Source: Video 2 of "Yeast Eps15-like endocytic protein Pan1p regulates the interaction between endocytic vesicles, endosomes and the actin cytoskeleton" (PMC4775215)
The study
The authors use live fluorescence imaging of budding yeast (S. cerevisiae), with mutants and drugs, to study how endocytic vesicles and endosomes relate to each other and to the actin cytoskeleton.

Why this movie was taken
Yeast has two kinds of actin assembly machinery, formins and the Arp2/3 complex, and the authors inhibited each one. Wild-type cells were treated for 30 min at 25 °C with 25 µM SMIFH2 (formin inhibitor, top row) or 100 µM CK-666 (Arp2/3 complex inhibitor, bottom row), then filmed by wide-field microscopy. Left: Hse1-3GFP, an ESCRT-0 protein used as an endosome marker (grey; green in merge). Centre: Abp140-tdTomato, used to label actin cables (grey; red in merge). Right: merge. Both colours were taken simultaneously. Arrowheads mark examples of Hse1p-labelled endosomes. One frame per second; the clock runs from 00:00 to 00:29. No scale bar is seen in the frames supplied. No untreated cells are labelled in this movie.

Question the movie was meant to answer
How do actin structures and the motion of Hse1p-labelled endosomes appear under each inhibitor?

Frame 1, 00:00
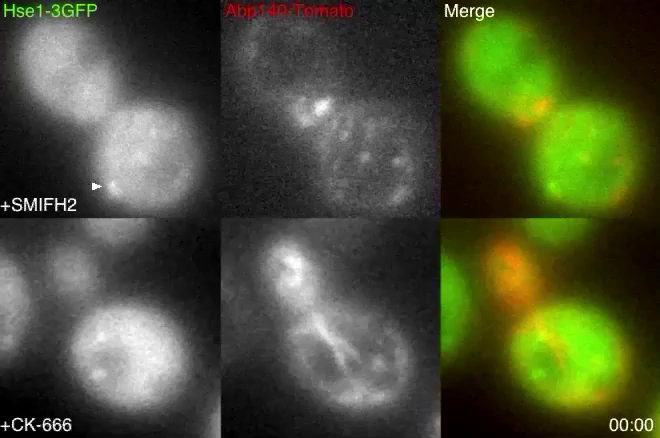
Budding yeast builds two main actin networks from one pool of monomers. Formins at the bud tip and neck spin out unbranched filaments that are bundled into cables, the tracks along which myosin V carries cargo into the bud. The Arp2/3 complex builds branched patches at the cortex that help pull endocytic vesicles inward. Those vesicles deliver cargo to endosomes, where Hse1, part of ESCRT-0, gathers ubiquitinated proteins for sorting toward the vacuole. Blocking each nucleator in turn probes which network endosome movement depends on.

After 30 min in SMIFH2, Abp140 marks scattered spots in the large round cell and a bright cluster near the junction with its neighbour, with no clear cables. The spots are probably Arp2/3-built patches, since Abp140 binds filamentous actin in general. In CK-666, a thick cable runs from the Abp140-rich bud through the neck into the mother, so formin-built actin persists; a few mother-cell spots and basal cortical signal remain.

Much Hse1 is diffuse in the cytosol in both cells, with a few endosomes standing out: one arrowed near the cortex under SMIFH2, and puncta beside a darker, probably vacuolar, region under CK-666. Their motion cannot yet be judged, and without an untreated cell, neither can the size of either drug effect.

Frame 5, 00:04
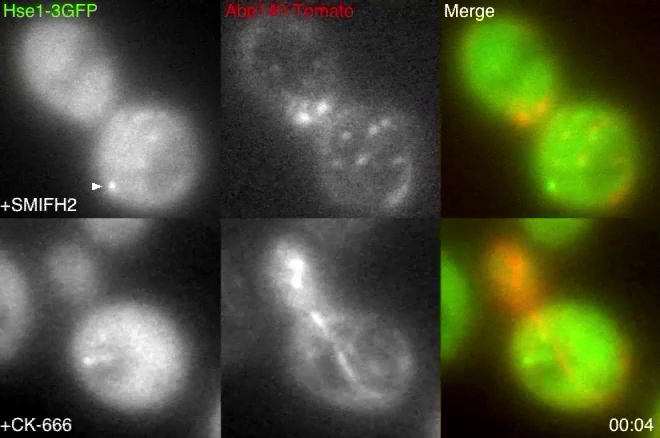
With formins inhibited, the arrowed endosome stays in place against the cortex for four seconds, as if held there or lacking a force to carry it. Actin in the same cell keeps remodelling: Abp140 spots shift and change in brightness, and a new pair appears on the side facing the neighbour. Such turnover within seconds fits Arp2/3-built endocytic patches, which supports the earlier reading. No cable appears among them.

With Arp2/3 inhibited, the forked cable gives way to a longer, thinner one running from the neck deep into the mother, while the spots and basal signal fade. In other work, formins at the bud and neck feed cables into the mother at a few tenths of a micrometre per second; growth, sliding or swinging into focus could all contribute here. The Hse1 puncta beside the vacuole also rearrange, leaving one bright punctum with an elongated signal beside it, so endosomes probably still move. Some CK-666 images look repeated (00:02 matches 00:00, 00:04 matches 00:03), so speeds cannot be read here.

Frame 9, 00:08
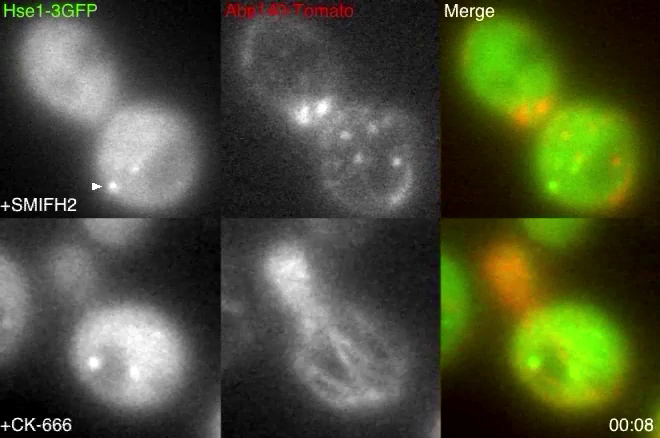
With formin-built actin still present under CK-666, the mother's cytoplasm is busy. The single long cable persists to about 00:07, then by 00:08 several thinner Abp140 cables fan from the neck and curve around a dark, probably vacuolar, region. Cables sliding or unbundling could do this, but the dark region sharpens at the same time, so a change of focal depth probably contributes. Hse1 puncta take up new positions around that region nearly every second, ending as a bright one on one flank and a dimmer one on the other. This supports endosome movement without Arp2/3 activity, though it does not show that cables carry them: diffusion or vacuole movement could also do so.

Under SMIFH2, the arrowed endosome still does not move, while a second Hse1 punctum becomes distinct deeper in the cell. Several Abp140 spots dim as one near the far side brightens, consistent with continued patch turnover. A curved cortical band persists there, so residual cables or merged patches cannot be excluded.

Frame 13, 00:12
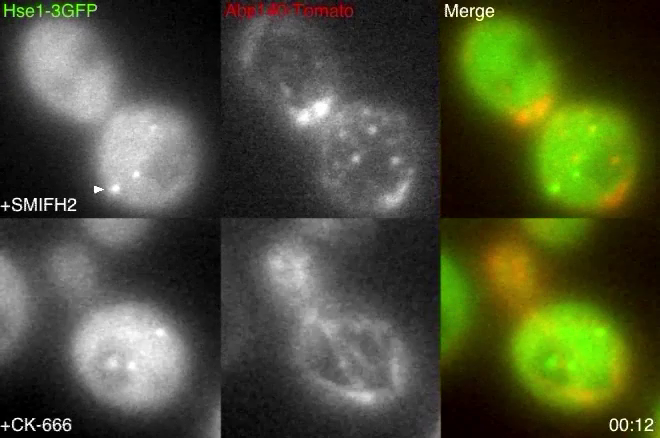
With Arp2/3 inhibited, formin-type cables keep rearranging within seconds. The fan merges into one thick cable by 00:09, which reaches the mother's far cortex at 00:10. By 00:12 it gives way to thinner strands and a bright band along that cortex, outlining a basket around two actin-poor regions; only the one on the punctum-rich side also excludes Hse1, so only that one is probably the vacuole. Sliding and bundling could do this, but cables crossing the focal plane probably contribute. The bright Hse1 punctum on the outer flank of the vacuole shifts inward by about a sixth of the mother's diameter between 00:09 and 00:10, ending over the vacuole, then dims close to the punctum on the inner flank. A third, near the cortex, appears at 00:09, fades, then sharpens by 00:12, suggesting movement in depth or a focus change. No punctum can be followed along a cable.

With formins inhibited, the arrowed endosome and its deeper neighbour shift only slightly, and a third becomes distinct nearer the neighbouring cell. Two Abp140 spots have held their places since 00:00 while others fade or brighten, within the roughly 18–22 s that the patch protein Abp1 lasts in other work (PMC4114835). Patch turnover nearby therefore does not visibly propel these endosomes. The cortical band brightens, its identity still unresolved.

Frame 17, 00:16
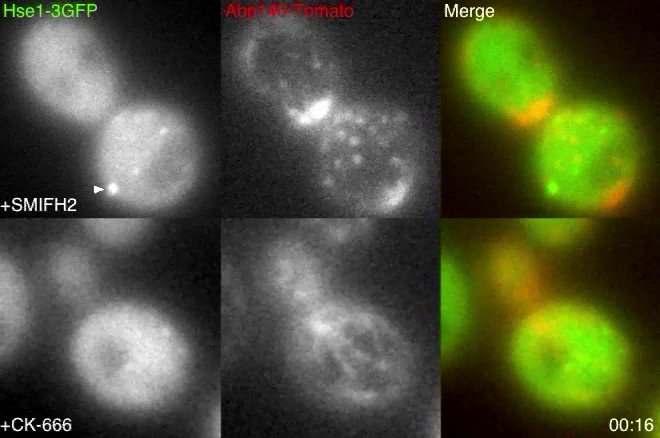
Under CK-666, cables still assemble and rearrange: the cortical basket gives way by 00:13 to one thick Abp140 cable running from the neck past the dark, probably vacuolar, region. By 00:15 several strands radiate from a bright focus on the mother side of the neck, and by 00:16 the focus remains above a finer mesh. Formins at the neck are the likely source, although cables swinging through the focal plane could look similar. The Hse1 puncta change just as quickly: the cortical one fades after 00:13, one stays beside the dark region until 00:15, and none is distinct at 00:16. They have probably moved out of focus, since dissolving this fast is less likely.

Under SMIFH2, the arrowed endosome briefly looks double at 00:13, then becomes a single brighter spot at the same cortical site. Two endosomes meeting or overlapping in depth would fit; fusion is not shown. Its deeper neighbour dims. New Abp140 spots appear toward the neighbouring cell and one near the arrowed endosome, again without visible transport.

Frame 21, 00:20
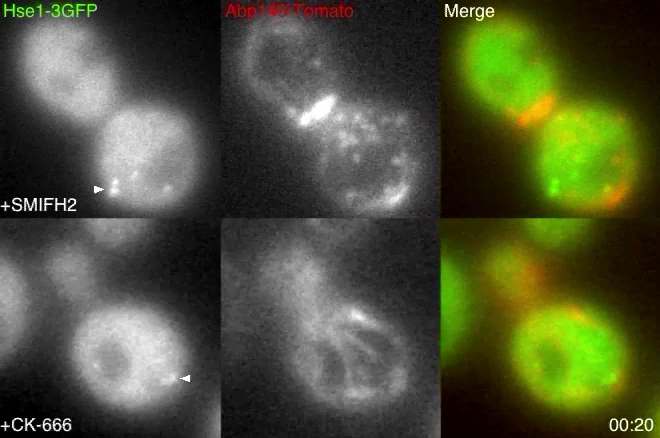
With formins inhibited, the arrowed endosome resolves again into two by 00:18 and the pair stays at the same cortical site to 00:20. This weakens fusion at 00:16 and favours two neighbouring endosomes that overlapped or jostled. They move only locally, while Abp140 spots keep changing and become more crowded toward the neighbouring cell. Another endosome becomes distinct near the opposite cortex by 00:20. The two brightest parts of the Abp140 junction cluster join into a bar by about 00:18. It could be merged patches or a division ring seen edge-on; a ring would mean some formin-built actin survived.

With Arp2/3 inhibited, cables remain dynamic. They radiate from the bright neck focus at 00:17, spread into separate strands by 00:19, and by 00:20 the focus has faded while a bright segment lies along the nearby mother cortex. Flow away from the neck would fit, as would bundling or a depth change. A bright Hse1 punctum reappears beside the vacuole at 00:17, supporting movement out of focus rather than dissolution. At 00:18 it is still visible when an arrowed punctum appears at the far cortex, so these are two different endosomes. The first then fades; the arrowed one dims at 00:19 and by 00:20 has moved along the cortex, away from the neck.

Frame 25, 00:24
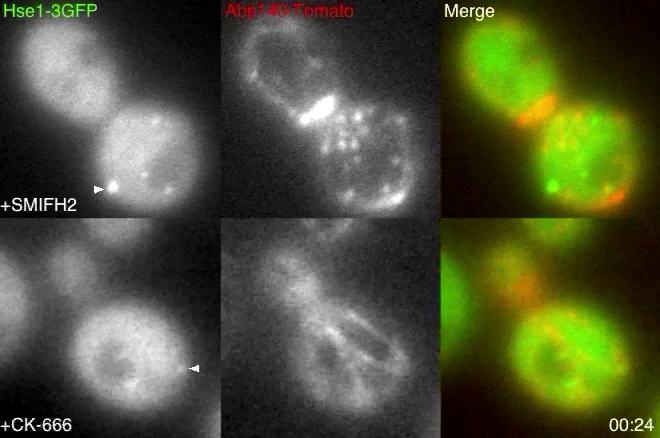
With Arp2/3 inhibited, the arrowed endosome, in view since 00:18, goes out and back, the clearest evidence so far for sustained movement. By 00:21–00:22 the Hse1 punctum lies inward from the far cortex and farther from the neck, about a quarter of the mother's diameter from its 00:19 position. It then returns outward by 00:23 and is a faint spot nearer the bud side at 00:24, in steps of up to about a tenth of that diameter per second. This back-and-forth could reflect diffusion, cytoplasmic flow or brief pulls. Formin-type cables keep reorganising: the cortical segment fades by 00:22, a bright focus forms near the neck at 00:23, and two long cables extend toward the far cortex at 00:24. One ends near the endosome, but proximity alone does not show transport.

With formins inhibited, the endosome pair closes up by 00:24 into one bright spot at the same cortical site, so fusion or renewed overlap remains possible. Two other endosomes, one at the opposite cortex and one near the neighbouring cell from 00:22, also barely move; only the deeper one drifts. Abp140 spots sharpen into a dense cluster facing the neighbour. The junction bar persists beyond a typical patch lifetime, favouring a ring or constantly renewed patches, although Abp140 has brightened across both cells and not only there.

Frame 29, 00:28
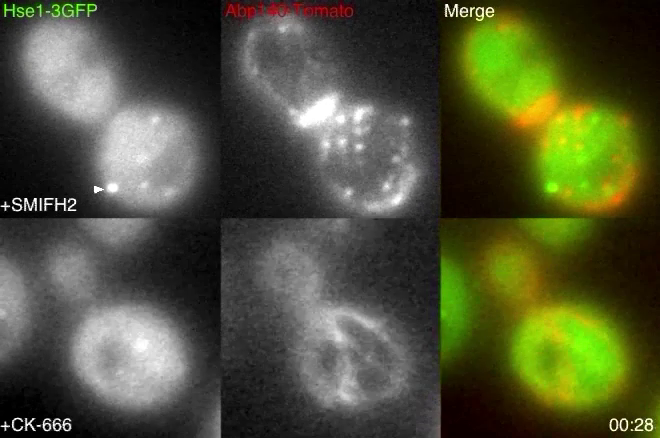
With Arp2/3 inhibited, endosomes still move within seconds and formin-type cables keep rearranging. The arrowed Hse1 punctum is faint at 00:25, bright just inside the far cortex at 00:26, right at the cortex by 00:27 and no longer distinct at 00:28. Meanwhile another bright punctum appears beside the vacuole at 00:25, shifts along its flank through 00:26 and 00:27, and is broad by 00:28, probably one endosome or a small group seen throughout. Branching strands resolve by 00:28 into two thick cables diverging from the neck, one along the cortex and one through the mother. This punctum lies between them, so cable-borne transport is still not shown. The actin-poor gap on the far side contains diffuse Hse1, so it is cytoplasm between cables rather than vacuole.

With formins inhibited, the arrowed endosome lengthens at 00:26 and is compact again by 00:28, without leaving its site. Repeated overlap of two endosomes fits better than fusion. The deeper endosome dims at 00:25–00:26, and a punctum appears farther along the same path at 00:27; if it is the same one, it moved about a tenth of the cell's diameter. Nearby Abp140 spots stay crowded, with a short streak among them at 00:27 that could be a residual cable or patches in line. The cortical band stays a continuous arc with separate spots inside it, so its nature remains open.

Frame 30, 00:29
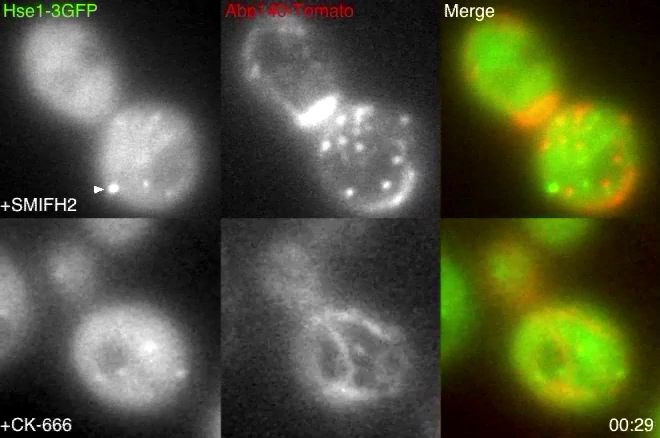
With Arp2/3 inhibited, formin-type cables remodel to the end. The thick cable through the mother is now thinner and curves from the neck around a dark region that excludes both Hse1 and Abp140, probably a vacuole. The cortical cable is patchier, and finer strands appear between the two. Unbundling or sliding could do this, as could a depth change. The broad Hse1 punctum stays beside the vacuole, while another sharpens at the cortex away from the neck; it may be the earlier arrowed endosome returning, since it lies about a tenth of the mother's diameter from where that one was last bright.

With formins inhibited, the arrowed endosome ends at the site where it began, and its deeper neighbour only sharpens. Most Abp140 spots persist. The cortical band remains a smooth arc, so surviving cables and dense patches both stay possible.

Overall, endosomes moved more where cables remained: the arrowed one typically by about 1% of its cell's diameter per second under SMIFH2 and about 7% under CK-666. This fits cable-dependent motion but does not prove it: there is one main cell per drug and no untreated cell here, and SMIFH2 also inhibits several animal myosins, fly myosin 5 among them, in other work (PMC8121067).

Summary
Budding yeast divides its actin between formin-built cables and Arp2/3-built cortical patches. Hse1 marks endosomes, which receive cargo internalised at patches.

With formins inhibited, Abp140 marks mainly spots, with no clear cables. Some spots appear and fade within seconds, while at least one holds its place from 00:00 to about 00:25; they crowd toward the neighbouring cell by 00:24. The bright signal at the cell junction joins from two spots into a bar by about 00:18. The arrowed endosome stays at one cortical site from 00:00 to 00:29, at times resolving into two. Two more endosomes that become distinct by 00:20–00:22 also barely move. A deeper endosome drifts between 00:07 and 00:24 and, if it is the same one at 00:27–00:29, covers about a quarter of the cell's diameter in all.

With Arp2/3 inhibited, cables persist and rearrange: one forked cable at 00:00, a fan at 00:08, a mesh below a neck focus at 00:16, and curved cables around a probable vacuole at 00:29. Hse1 puncta change position or leave focus within seconds. The arrowed one, followed from 00:18 to 00:27, goes out and back near the cortex over about a quarter of the mother's diameter. Focus changes probably add to some of these differences.

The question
The movie answers this partly. Under SMIFH2, actin appears as spots plus a junction bar and a cortical arc, and the arrowed endosome barely moves (00:00, 00:08, 00:16, 00:24, 00:29), typically about 1% of the cell's diameter per second. Under CK-666, cables dominate and endosomes appear more mobile: puncta beside the vacuole at 00:08 are absent at 00:16, and the arrowed punctum typically moves about 7% of the mother's diameter per second. In a separate untreated recording from the same study (Video 1), the mother has cables and one endosome crosses about half of it toward the bud in 5 s, close to a cable, while others only jitter.

This fits endosome motion that depends on formin-built cables more than on Arp2/3. However, no punctum is seen travelling along a cable here, each drug is represented by one main cell, and the deeper SMIFH2 endosome does move. SMIFH2 also inhibits some animal myosins (PMC8121067). The repeated CK-666 images all fall before 00:05, but focus changes limit any speed estimate. The size and specificity of each effect remain open.

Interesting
1. Under SMIFH2, the junction signal becomes a persistent bar by about 00:18, and a smooth arc along the opposite cortex brightens relative to its cell, mostly between 00:09 and 00:15. These could be a division ring and cables that survived the drug, or dense patches. Abp140 also brightens by about 40% across both cells while the background falls, so brightening of the bar alone does not show local assembly. I am unsure. Imaging Myo1 (ring) and Abp1 (patches) with Abp140, in drug and in a formin temperature-sensitive mutant, would separate these.

2. The arrowed endosome under SMIFH2 repeatedly resolves into two (around 00:13, 00:18–00:20, 00:22 and 00:26) yet stays at one site. Two endosomes may be tethered to each other or to the cortex. I am moderately confident that there are two, but not that they are tethered. Fast z-stacks with a second endosome marker, and tethering mutants, would test this.

3. Under CK-666, Abp140 in the bud falls by about a third, mostly between 00:08 and 00:15, while the mother's level stays about the same. Bleaching alone should dim both, so the bud drifting out of focus or a real loss of bud actin is more likely; I favour focus. Z-stacks with a bleaching control would decide.

